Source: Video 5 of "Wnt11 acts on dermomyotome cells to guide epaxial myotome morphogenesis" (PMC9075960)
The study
The authors use living medaka fish (Oryzias latipes) embryos to study how the dorsal trunk muscle precursors on either side of the neural tube take shape, and test the roles of the transcription factor gene zic1 and the signalling gene wnt11.

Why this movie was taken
It belongs to the wnt11 knock-down experiments. A Tg(zic1:GFP) embryo was injected at the one-cell stage with a light-cleavable wnt11 Photo-Morpholino, which was activated with light at the 4-somite stage, after gastrulation. GFP is driven by the zic1 promoter and enhancers and is used to see dorsal somite cells; zic1 is also expressed in neural tissue. Single panel, greyscale, confocal, dorsal view, anterior to the left, with the 15th somite in the centre. The embryo is at the 24-somite stage (about 2.4 days after fertilization). Z-stacks were taken every 10 min; the printed clock is in minutes and runs from 0 to 610. Scale bar 50 µm.

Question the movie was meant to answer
How do the GFP-labelled dorsal somite cells look and behave over this period when wnt11 is knocked down?

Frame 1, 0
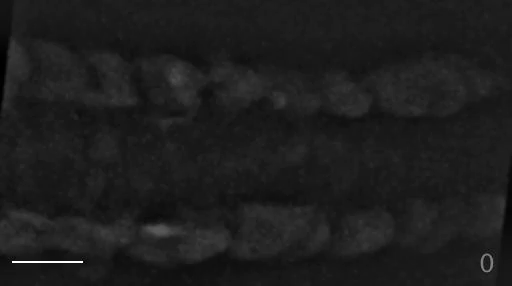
The two rows of GFP-labelled blocks are the dorsal parts of the left and right somites, with the neural tube running between them. In the fish trunk, these dorsal somite tips must grow up and over the neural tube until the two sides meet at the midline and cover it with epaxial muscle. The outer layer, the dermomyotome, supplies muscle precursors. zic1 marks dorsal identity, so the reporter identifies dorsal somite cells but does not show whether they are moving. Wnt11 often acts through non-canonical signalling to the cytoskeleton; in chick, silencing it in the dorsomedial dermomyotome keeps labelled cells out of the layer over the neural tube (PMC3966816). The knock-down, activated after gastrulation to spare earlier movements, tests whether these cells need Wnt11 to become protrusive.

At the start, the somites are still lateral, leaving a gap of roughly 70 µm over the neural tube, where only faint signal is present. Reporter signal is weak, probably because GFP is still accumulating. Most blocks have smooth, rounded edges and cells packed together. A few cells are brighter, including one elongated along the body axis. One thin cell beside an anterior somite has a short, pointed extension toward the midline, possibly a small protrusion. An unmanipulated reporter embryo of this stage also starts with compact, mostly smooth somites, so this state alone is not a sign of Wnt11 loss.

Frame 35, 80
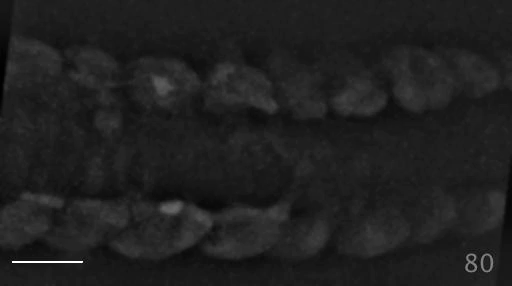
The dorsal somite cells are active but have not advanced: after 80 minutes the two rows still face each other across about the same gap, roughly 75 µm, over the neural tube. That is not yet a defect, because in an unmanipulated embryo of the same stage the gap also stays unchanged over this time.

Individual somites now look rounder and more clearly separated, probably as their cells pack together and boundaries sharpen. The bright cell in one somite shortens, tilts and becomes compact again, suggesting cytoskeletal remodelling in place. On both sides, a somite's medial edge forms a blunt point directed obliquely backward, and these points persist for several time points without crossing the gap.

Over the neural tube, a cell beside an anterior somite is the most extended. At 60 and 70 minutes it has a long thin stalk and a bulb at its inner end, together about 60 µm long, and at 80 a rounded body on a short stalk. It may be a neural or neural crest cell, or a somite cell reaching inward; a change in sampled depth could exaggerate its shortening. Somite GFP has not clearly brightened, so accumulation remains unproven.

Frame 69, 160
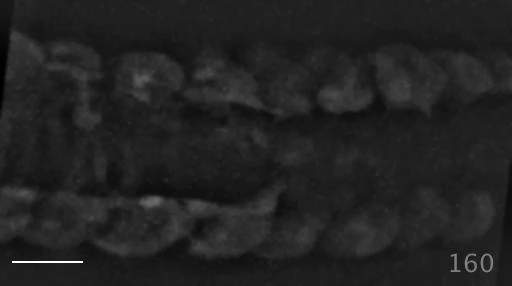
The dorsal somite cells are clearly protrusive, so losing Wnt11 has not abolished their ability to extend, but the extensions are few. The gap over the neural tube is still about 75 µm, which is no defect in itself: it does not close in an unmanipulated embryo at this stage either.

On one side, a somite's backward point swells by 100 minutes into a blunt, club-like projection toward the midline. By 120 it is gone, and the same corner then draws out into a thin taper running backward along its neighbour. Some of this change may come from a brief tilt of the embryo. On the other side, cells form a flattened strip along the medial edge, and its rear corner turns up into a spike that lasts from 120 to 160 and reaches roughly 10 µm into the gap. Cells at the edges thus seem to elongate mostly along the body axis, apart from these points.

The stalked cell beside the anterior somite keeps a neck and a rounded inner body at nearly every time point, reaching about 30 µm inward at 160. Its link to the somite favours an attached, lasting extension, although its identity is still uncertain.

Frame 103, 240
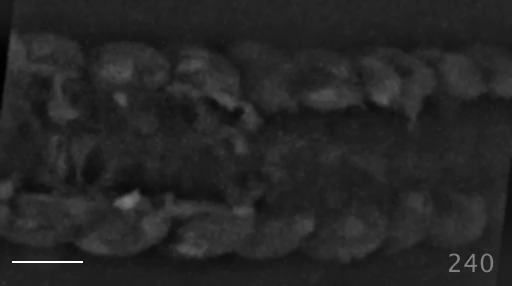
The dorsal somite cells extend further into the gap than before, but many extensions change within 10–20 minutes, and the main medial edges remain about 75–80 µm apart. The taper that ran backward along its neighbour kinks at 180, then at 200 bends inward as a long, forked strand over the neural tube. By 220 it has largely returned to a taper, and now it is a kinked process with a lumpy tip. Beside the next somite forward, a bright process lengthens into a column at 210, leaving only a small rounded spot at 240. Because several sites lengthen together at 200–210, embryo tilt or a change in sampled depth may exaggerate this.

One reach does last: the stalked cell beside the most anterior somite keeps its neck and inner body throughout, extending 25–55 µm from the somite edge as sampling varies. Stable attachment is therefore possible here.

Across the gap, the spike seen at 160 collapses by 180. A posterior somite's point flattens, then regrows to roughly 15 µm. The stalked cell and inner columns could also be neural crest or neural cells, and the single bright processes are the clearer evidence of somite protrusion.

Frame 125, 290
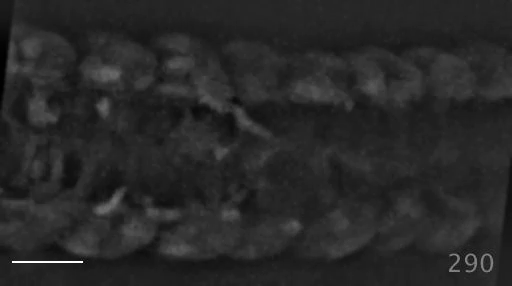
Two dorsal somite edge cells now hold elongated shapes, so extensions here can last. On one side, the bright compact cell at the medial edge of an anterior somite sends up a spike by 250. By 260 the whole cell has become a slanted spindle about 25–30 µm long, and it stays that way to 290, leaning backward and inward. On the other side, the lumpy process first gathers into a short body about 15–20 µm long at 260, then stretches step by step into a straight strand of 30–35 µm at 290, lying obliquely backward and reaching roughly 20 µm over the neural tube, still joined to its somite by a narrow neck.

Both look like single cells polarising and elongating, not a tissue front moving together. More posteriorly, the spike seen at 240 withdraws by about 270, and a neighbouring somite gains only a small point. The flattened medial strip shortens into separate pieces, perhaps as its cells contract or lose contact. The somites stay about 80 µm apart, as they do without knock-down at this stage. In an unmanipulated embryo, more edge cells are bright and extended by this time, mainly on one side, so the number of extending cells may be what is reduced.

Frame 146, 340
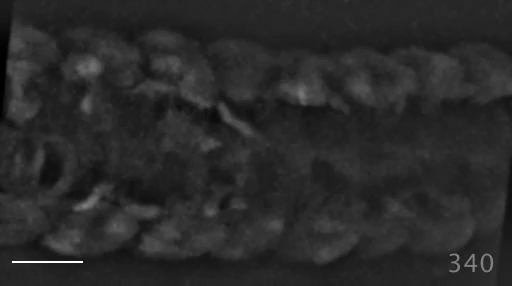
The dorsal somite cells keep extending one by one, and the gap over the neural tube remains about 80 µm. The straight strand lengthens slightly, from 30–35 to nearly 40 µm, and keeps its orientation, but its neck is barely visible by 340. That cell may be loosening from its somite, or the neck may lie outside the sampled depth.

Across the gap, the spindle cell stands more upright at 300, broadens at its inner end by 310–320, then becomes ragged and lies flatter by 340. This looks like remodelling of its leading end.

Beside the most anterior somite, the stalked cell still ends in a rounded lobe, as it has for hours, although it is now reaching the edge of the field. The small bright body behind it becomes pear-shaped and by 330–340 shows a thin link to its somite. These links fit somite cells, though neural crest cells passing the edge, or shifting depth, could look the same. One compact medial cell is replaced by two bodies from 330, which could be division or a neighbour coming into view. The whole embryo continues its steady forward drift, about 10 µm in this interval; this is not migration.

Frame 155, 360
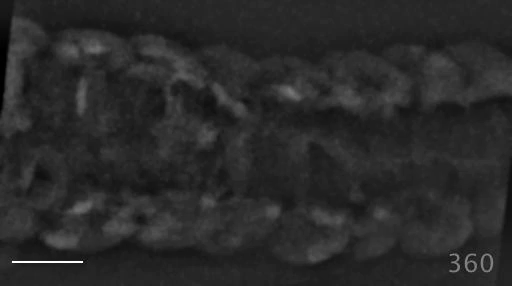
The dorsal somite cells keep reshaping one at a time, with some extending while others retract, and the gap over the neural tube stays at about 75 µm. In an anterior somite, the small pear-shaped body lengthens by 360 into a straight rod about 25 µm long, pointing across the gap. The bright compact cell lateral to it spreads at 350 and appears as two bodies by 360, which could be division or an overlapping neighbour.

The strand further back shortens slightly, from about 40 to 35 µm, thickens and is again broadly continuous with its somite edge. This weakens my suggestion that it was loosening: the cell probably stayed attached, and its base was simply out of the sampled depth.

Across the gap, the spindle cell is still slanted at 350 but is compact against its somite by 360, so its extension has shortened or is no longer sampled. Many structures shift together at 360, so a change in tilt or depth probably exaggerates these differences. The somites themselves hold their places, as they also do at this stage without the knock-down.

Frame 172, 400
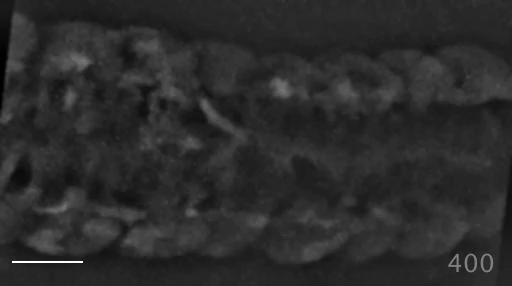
The dorsal somite cells still elongate individually, and the medial edges of the somites remain about 80 µm apart. The attached strand forks briefly at its tip at 370 and thickens by 390, then is a smooth, slender process about 45 µm long at 400. This argues against a lasting contraction; it is only a little longer than at 350, so it is mostly holding its reach.

Across the gap, the former spindle cell flattens progressively from 380 into a thin crescent along the somite edge, with one broader end still turned inward. A neighbour behind it also appears drawn out lengthwise, so some elongation runs along the body axis instead of toward the midline. In an unmanipulated embryo at this time, both somite edges carry many bright cells with short inward processes; here such cells are sparser, especially posteriorly, which fits a need for Wnt11 but is a comparison of single embryos.

The anterior rod shrinks to a spot at 370, returns at 380–390 and shrinks again at 400 as other structures shift. Its lengthening at 360 was therefore probably exaggerated by tilt or depth. Fine branched processes join faint bodies over the neural tube; they could be somite protrusions, neural crest or zic1-expressing neural cells.

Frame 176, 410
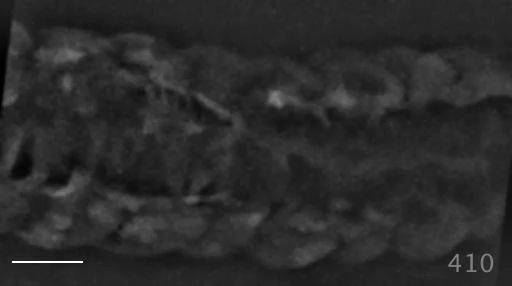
The dorsal somite cells show more of their fine processes, while the two rows still lie about 75–80 µm apart. The long strand keeps roughly its length but is thinner and straighter and swings closer to its somite's edge. It is now continuous with a line of cells running forward, and fine side branches bridge to the faint network over the neural tube. This supports an attached somite cell, although neural crest or neural cells could contribute to that network.

In a more posterior somite, the bright compact cell now appears joined to a thin backward process with short branched tips pointing inward. Across the gap, a small spot becomes a slender spindle along the body axis. Cells can thus still make fine protrusions, many of them running lengthwise rather than toward the midline.

Somite outlines also change on both sides within this single 10-minute step, so a shift in tilt or depth probably revealed some processes that were already there.

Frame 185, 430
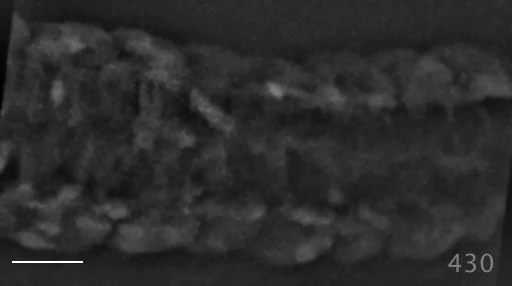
The anterior half gains structures running across the body axis, while the somite rows stay about 75 µm apart. Next to an anterior somite, the short comb of processes seen at 410 becomes, by 430, parallel strands reaching roughly 30–40 µm over the neural tube to a faint cluster. These may be somite protrusions, but transverse columns of zic1-expressing neural cells would look similar: other reporter embryos, including zic1 mutants with few somite protrusions, show such columns over the neural tube. They are therefore weak evidence for inward polarity. The bright spot further forward is clearer, stretching toward the midline to about 15 µm.

The long strand gains a knob at its inner end at 420 and is a thick, blunt rod by 430, about as long as before. It no longer looks continuous with the line of cells in front, so it is probably gathering its cytoplasm or loosening from them.

Further back, the branched tips shorten, leaving cells joined lengthwise, and only small spikes appear on a posterior somite. Dark spaces near the neural tube fill in at the same time, so changed depth may exaggerate the anterior strands.

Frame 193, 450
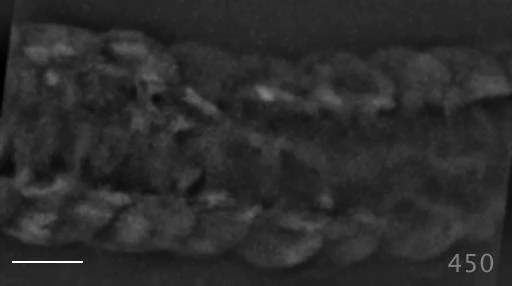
The cells over the neural tube on the two sides are doing opposite things: some transverse strands lose definition while a new inward process becomes clear, and the gap stays at about 75–80 µm. The parallel strands beside the anterior somite lose their order by 440 and are an irregular mesh with dark holes by 450, still thinly linked to the inner cluster. They were therefore short-lived, or partly a product of sampled depth. The small anterior cell rounds up from its stretched shape.

Across the gap, a thin curved process rises from an anterior somite edge at 440 and is a thicker column by 450, reaching roughly 30 µm over the neural tube. It starts close to where the crescent cell had turned its end inward, so it is probably that cell extending again, although a neural or crest cell touching the edge could look the same.

The blunt rod narrows to a tapered spindle, its bright part now about 30 µm long, whose inner tip trails toward faint midline cells. Its thickening at 430 was thus temporary. The bright compact cell behind it rounds at 440, then lengthens along the body axis.

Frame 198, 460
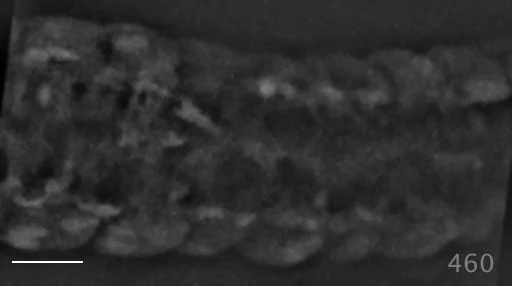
The dorsal somite cells go on changing shape one at a time, and the main edges are still about 75–80 µm apart. The spindle cell and the inner cluster both lie about 10 µm nearer the opposite side, but cells across the gap shift the same way, so the embryo has probably rolled and this is not inward migration. The spindle does look thicker at its outer end and remains elongated.

On the opposite side, the column seen at 450 is shorter and fainter but still rises about 20–25 µm from its somite edge, so it has not been lost; the roll probably hides part of it. A cell on an anterior somite edge becomes a slender spindle along the body axis, while the strip in front of it curves into a cup with both ends turned inward, as if anchored at its middle.

The bright compact cell, drawn out at 450, rounds up again beside a smaller body. It has probably retracted; division is possible but unproven. The mesh persists, with clearer gaps between its strands.

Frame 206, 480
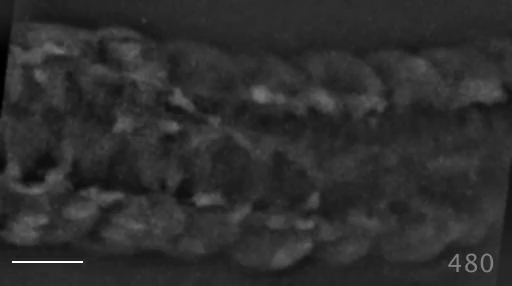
The dorsal somite cells keep remodelling singly, and the main edges remain about 75–80 µm apart. The spindle cell changes most. It narrows toward its inner end at 470, and by 480 its body is gathered near the somite, about 20 µm long, with only a thin process linking it to a small tip. The cell has probably pulled its body back while the tip stays attached, which suggests that some adhesion over the neural tube holds.

The mesh beside it fades, leaving a star-shaped inner body and a compact neighbour, so its strands withdrew or left the sampled depth. Across the gap, the cup looks broken at 470 but is a smooth U at 480, its arms reaching roughly 25 µm inward; the rear arm is the column that rose from this edge earlier. A small posterior point persists as a clearer, short upright body.

The bright compact cell flattens lengthwise again, so its rounding was temporary, with no clear sign of division. Uneven shifts of the somite edges suggest that some of this comes from changing tilt.

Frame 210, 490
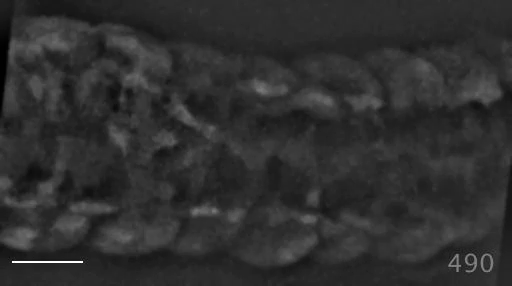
The dorsal somite cells are elongated along their somite edges on both sides, but single cells still reach inward. The anterior edges lie about 80–90 µm apart; because the outer borders move outward too, the sampled depth has probably changed rather than the tissue retreating.

The spindle cell is once more a continuous rod about 40 µm long, with its body filling what had been a thin process. Its gathering at 480 was therefore temporary or partly an effect of depth, while the persistent inner tip still fits an attachment over the neural tube. The star-shaped inner body draws into a taper pointing toward the opposite side, and its neighbour spreads.

The bright compact cell flattens further, and small inward points on the cells behind it smooth away. Across the gap, several medial cells form a row of flat, lengthwise strips and the small upright posterior body persists. The cup loses its smooth U, but its rear arm lengthens to a faint column reaching about 35 µm over the neural tube. Inward polarity thus survives in single cells on both sides, while most edge cells lie parallel to the midline.

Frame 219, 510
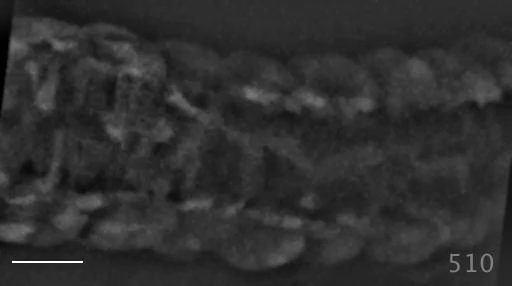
The most anterior cells now extend across much of the neural tube from both sides, while the posterior somite edges remain about 75–80 µm apart. The rear arm of the former cup is still present: at 500 a compact bright body sits at its base with the faint column above it, and by 510 it is a slender process about 40 µm long. The reach is thus an existing extension becoming clearer, probably with some growth. Opposite it, two small bodies at 500 give way to a blunt column about 25–30 µm long, leaving the tips only about 20 µm apart. Changing depth could have joined the two bodies, so fusion is not implied, and neural or crest cells could contribute to either column.

The star-shaped body and its neighbour draw closer and appear bridged, with fine strands running back toward their somite. The spindle cell stays long and tapers toward faint midline cells. Further back, edge cells remain mostly lengthwise, their inner borders only slightly jagged, and the small upright posterior body rounds up. In an unmanipulated embryo these edges carry many more inward teeth at this time, so it is the sparse posterior protrusion, not the open gap, that stands out.

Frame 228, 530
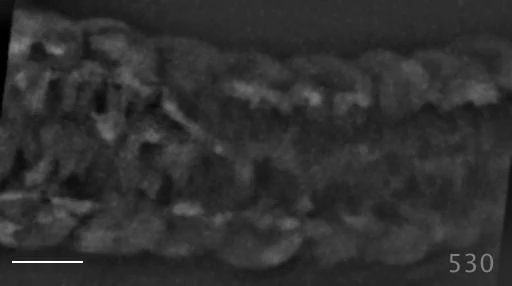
The anterior process over the neural tube is less distinct, and only the spindle cell clearly extends. The slender process of about 40 µm broadens but remains continuous at 520. By 530 a short, oblique body lies near its base, with faint signal still along the line of the process above it, so a depth change is a better explanation than full withdrawal. The opposing column is also fainter but still traceable. The edge cells below lie as a thin lengthwise strip. There is no lasting meeting of the two tips.

The spindle cell does the reverse: it stretches to about 50 µm, with a small bright tip over the neural tube, supporting an attached leading end. The star-shaped body becomes a wedge tied to its somite by parallel strands. The same strands have been visible since about 500, so their fading at 480 was partly due to depth rather than full withdrawal.

Further back, edge cells show short inward teeth, and the main edges stay about 75–80 µm apart, as expected at this stage even without the knock-down.

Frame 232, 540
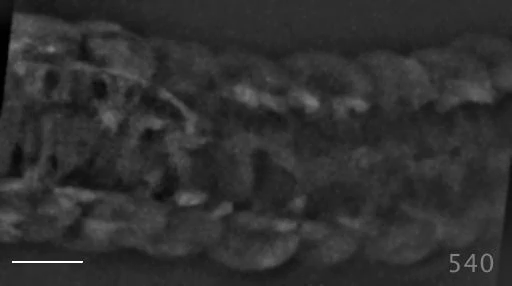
The leading dorsal somite cell loses its long straight reach. The spindle cell shortens from about 50 to roughly 40 µm, bows, and hooks its inner end more directly toward the midline, and the small bright tip beyond it is no longer visible. The attachment I inferred there has probably released, or the tip has left the sampled depth. The cell is still polarised inward, so its reach is less stable but its direction is kept.

The wedge-shaped body is more compact and star-like, and slightly nearer its somite. Its strands now frame rounded gaps beneath a thin lengthwise line of cells, as if neighbours were connected in a net; zic1-expressing neural cells may form part of it.

Across the gap, the anterior process is again a slender column about 40 µm long joined to the somite edge. Its return at the same place confirms that it had not withdrawn at 530 and makes it a lasting extension. Further back, one edge cell tilts inward and its neighbour sits about 5–7 µm closer to the midline, but the edges there are still about 75–80 µm apart, so this is not tissue advance.

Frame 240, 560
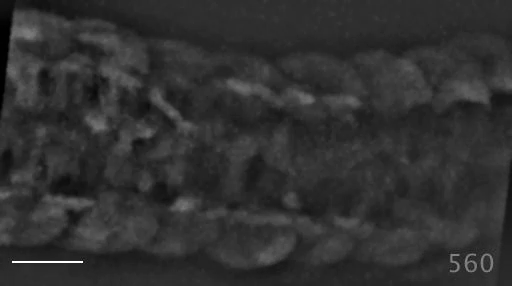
The dorsal somite cells reshape without closing the gap, and along the posterior edges they flatten further. The three bright edge cells, bulky and toothed at 540, become nearly continuous lengthwise strips by 560. Across the gap, the cell that had tilted inward disappears into a similar strip, so its tilt did not lead to advance. The inner borders there are still about 75–80 µm apart.

The spindle cell loses its hook by 550 and is a straight rod of about 40 µm by 560, its inner end again near a faint tip. It probably stayed polarised and renewed its reach, so lasting release at 540 is less likely. The body beside the star-shaped cell sends a blunt arm toward the opposite side. The faint opposing anterior column is clear at 550 and broken and blurred at 560; as it has faded and returned in place before, loss cannot be concluded. The small posterior body rounds up, apparently separate from its somite edge. Forward drift and changing depth contribute anteriorly, where the cell line also breaks up.

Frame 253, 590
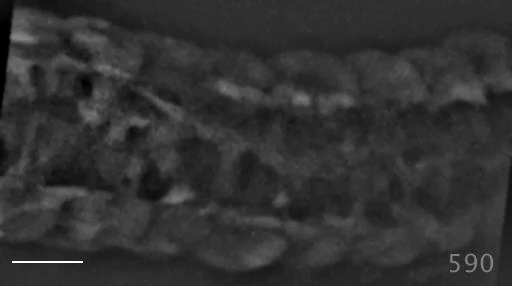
The dorsal somite cells keep elongating singly while their somites stay put: the posterior inner borders are still about 75–80 µm apart. The spindle cell tapers at its outer end by 570, widens toward its inner end by 580, and by 590 is a thin process of about 45 µm, almost continuous with the lengthwise cells in front. A fainter trail continues from its inner end over the neural tube, though that could be another cell. Its body has probably shifted toward the leading end while the rear stays tethered.

Across the gap, the most anterior column is plain again at 570 and 590, still rising from its somite edge over the neural tube. A lasting inward reach therefore exists on both sides, beside many changing ones.

The blunt arm beside the star-shaped body shortens by 580, leaving an arched cell, so that reach did not last. The posterior strips thicken into three separate bodies by 570–580, making their flattening at 560 temporary. Across the gap, a medial cell becomes a bright wedge, and the small round body turns pointed by 580, suggesting local protrusion. Forward drift, and probably changing depth, still alter the anterior network.

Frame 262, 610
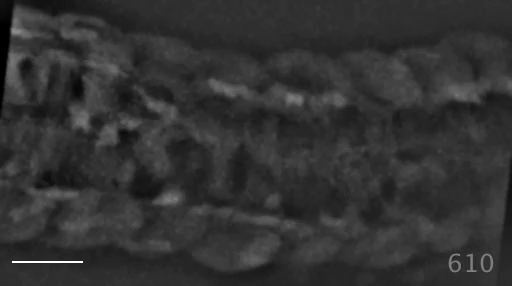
The dorsal somite cells end the movie still changing shape one by one, with the posterior inner borders about 80 µm apart. The spindle cell shortens from about 45 to 30–35 µm as its body thickens toward the inner end by 600, then becomes a kinked body with a thin outer tail at 610. It has probably contracted while still tethered.

The arched cell flattens into a lengthwise bar joined to a compact block at 600, but by 610 the block and a smaller body lie apart. This could be a broken contact or separate cells at changing depth; division is unproven. The anterior strands form clearer parallel columns between dark slots; these may be neural cells. The opposite anterior column is faint as it nears the edge of the field.

Across the gap, the wedge and pointed body are less pointed, while edge cells lie in a long thin strip. Over 610 minutes, protrusion and inward polarity persist in single cells. The open gap says little about Wnt11, because an unmanipulated embryo also keeps its gap, about 85–90 µm, over the same period. What differs is the edge: there, rows of bright cells on both sides bear many inward processes, whereas the posterior edges here stay sparse and mostly lengthwise. That fits a role for Wnt11 in protrusion, though it compares single embryos.

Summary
Medaka dorsal somite cells must extend over the neural tube so that left and right epaxial muscle can later meet at the midline. With wnt11 knocked down, single cells reached inward, but most somite edges stayed sparsely protrusive. At 0 min the GFP-labelled somites were mostly compact and smooth-edged, about 70 µm apart. A stalked cell beside an anterior somite reached over the neural tube from about 60 min and was still there at 340, before drift carried it to the field's edge. By 160 min a few edge cells had formed spikes and tapers, many short-lived. From about 270 min one cell, tethered to its somite, stretched into an oblique strand of 30–35 µm at 290, 40 µm by 340–350, about 45 µm by 400 and 50 µm at 530, then was shorter and kinked at 610. Across the gap, an anterior process seen from about 440 reached 40 µm by 510; it faded at times but was still present at 590. Posterior edge cells mostly lay along the body axis. The posterior gap stayed at 70–80 µm. The embryo drifted forward steadily, and changing tilt and depth affect many details.

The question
The movie shows how the cells behave: they change shape and can polarise inward, but extensions are few, with a small number of lasting ones. Frames 270–350 show a strand forming, 440–590 the lasting anterior process, and 510–610 the sparse, lengthwise posterior edges. The unclosed gap is not evidence of a defect: in the study's unmanipulated reporter embryo of the same stage, the gap also stayed at about 85–90 µm for 640 min. The difference lies at the edges. In that embryo, inward bumps rose from about 1.4 to 4.5 per 100 µm of edge between the first 100 min and the period after 450 min; at the posterior edges here they went only from about 2.2 to 2.8. This fits Wnt11 promoting protrusion, and in chick Wnt11 is needed for cells of the dorsomedial dermomyotome to reach the layer over the neural tube (PMC3966816). It remains a comparison of single embryos with different contrast, and without a control-injected embryo. Traction and coordination were not measured. Ten-minute sampling could also miss short-lived fine protrusions.

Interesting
1. One strand cell stays extended for over five hours, and an opposite process for at least two. Individual cells can therefore keep a long reach with reduced Wnt11, perhaps because some Wnt11 remains or because Wnt11 sets how many cells extend. I am confident of the persistence, not of the mechanism. Counting protrusions per somite with a membrane label, in several control-injected and knock-down embryos, would separate these.

2. Anterior cells form transverse columns over the neural tube while posterior edges stay simpler. Anterior somites are older, so this could be maturation. But similar columns appear in the study's zic1 mutant movie before many somite protrusions do, so many may be zic1-expressing neural cells or neural crest. Confidence in cell origin is low. Photoconverting single somite cells, with neural and crest markers, would test it.

3. Bright edge cells repeatedly round up, and bodies sometimes appear in pairs. This could be division competing with protrusion, retraction, or overlapping neighbours. Confidence in division is low. A nuclear histone marker imaged every 1–2 minutes, in knock-down and control, would count mitoses and relate them to protrusion.

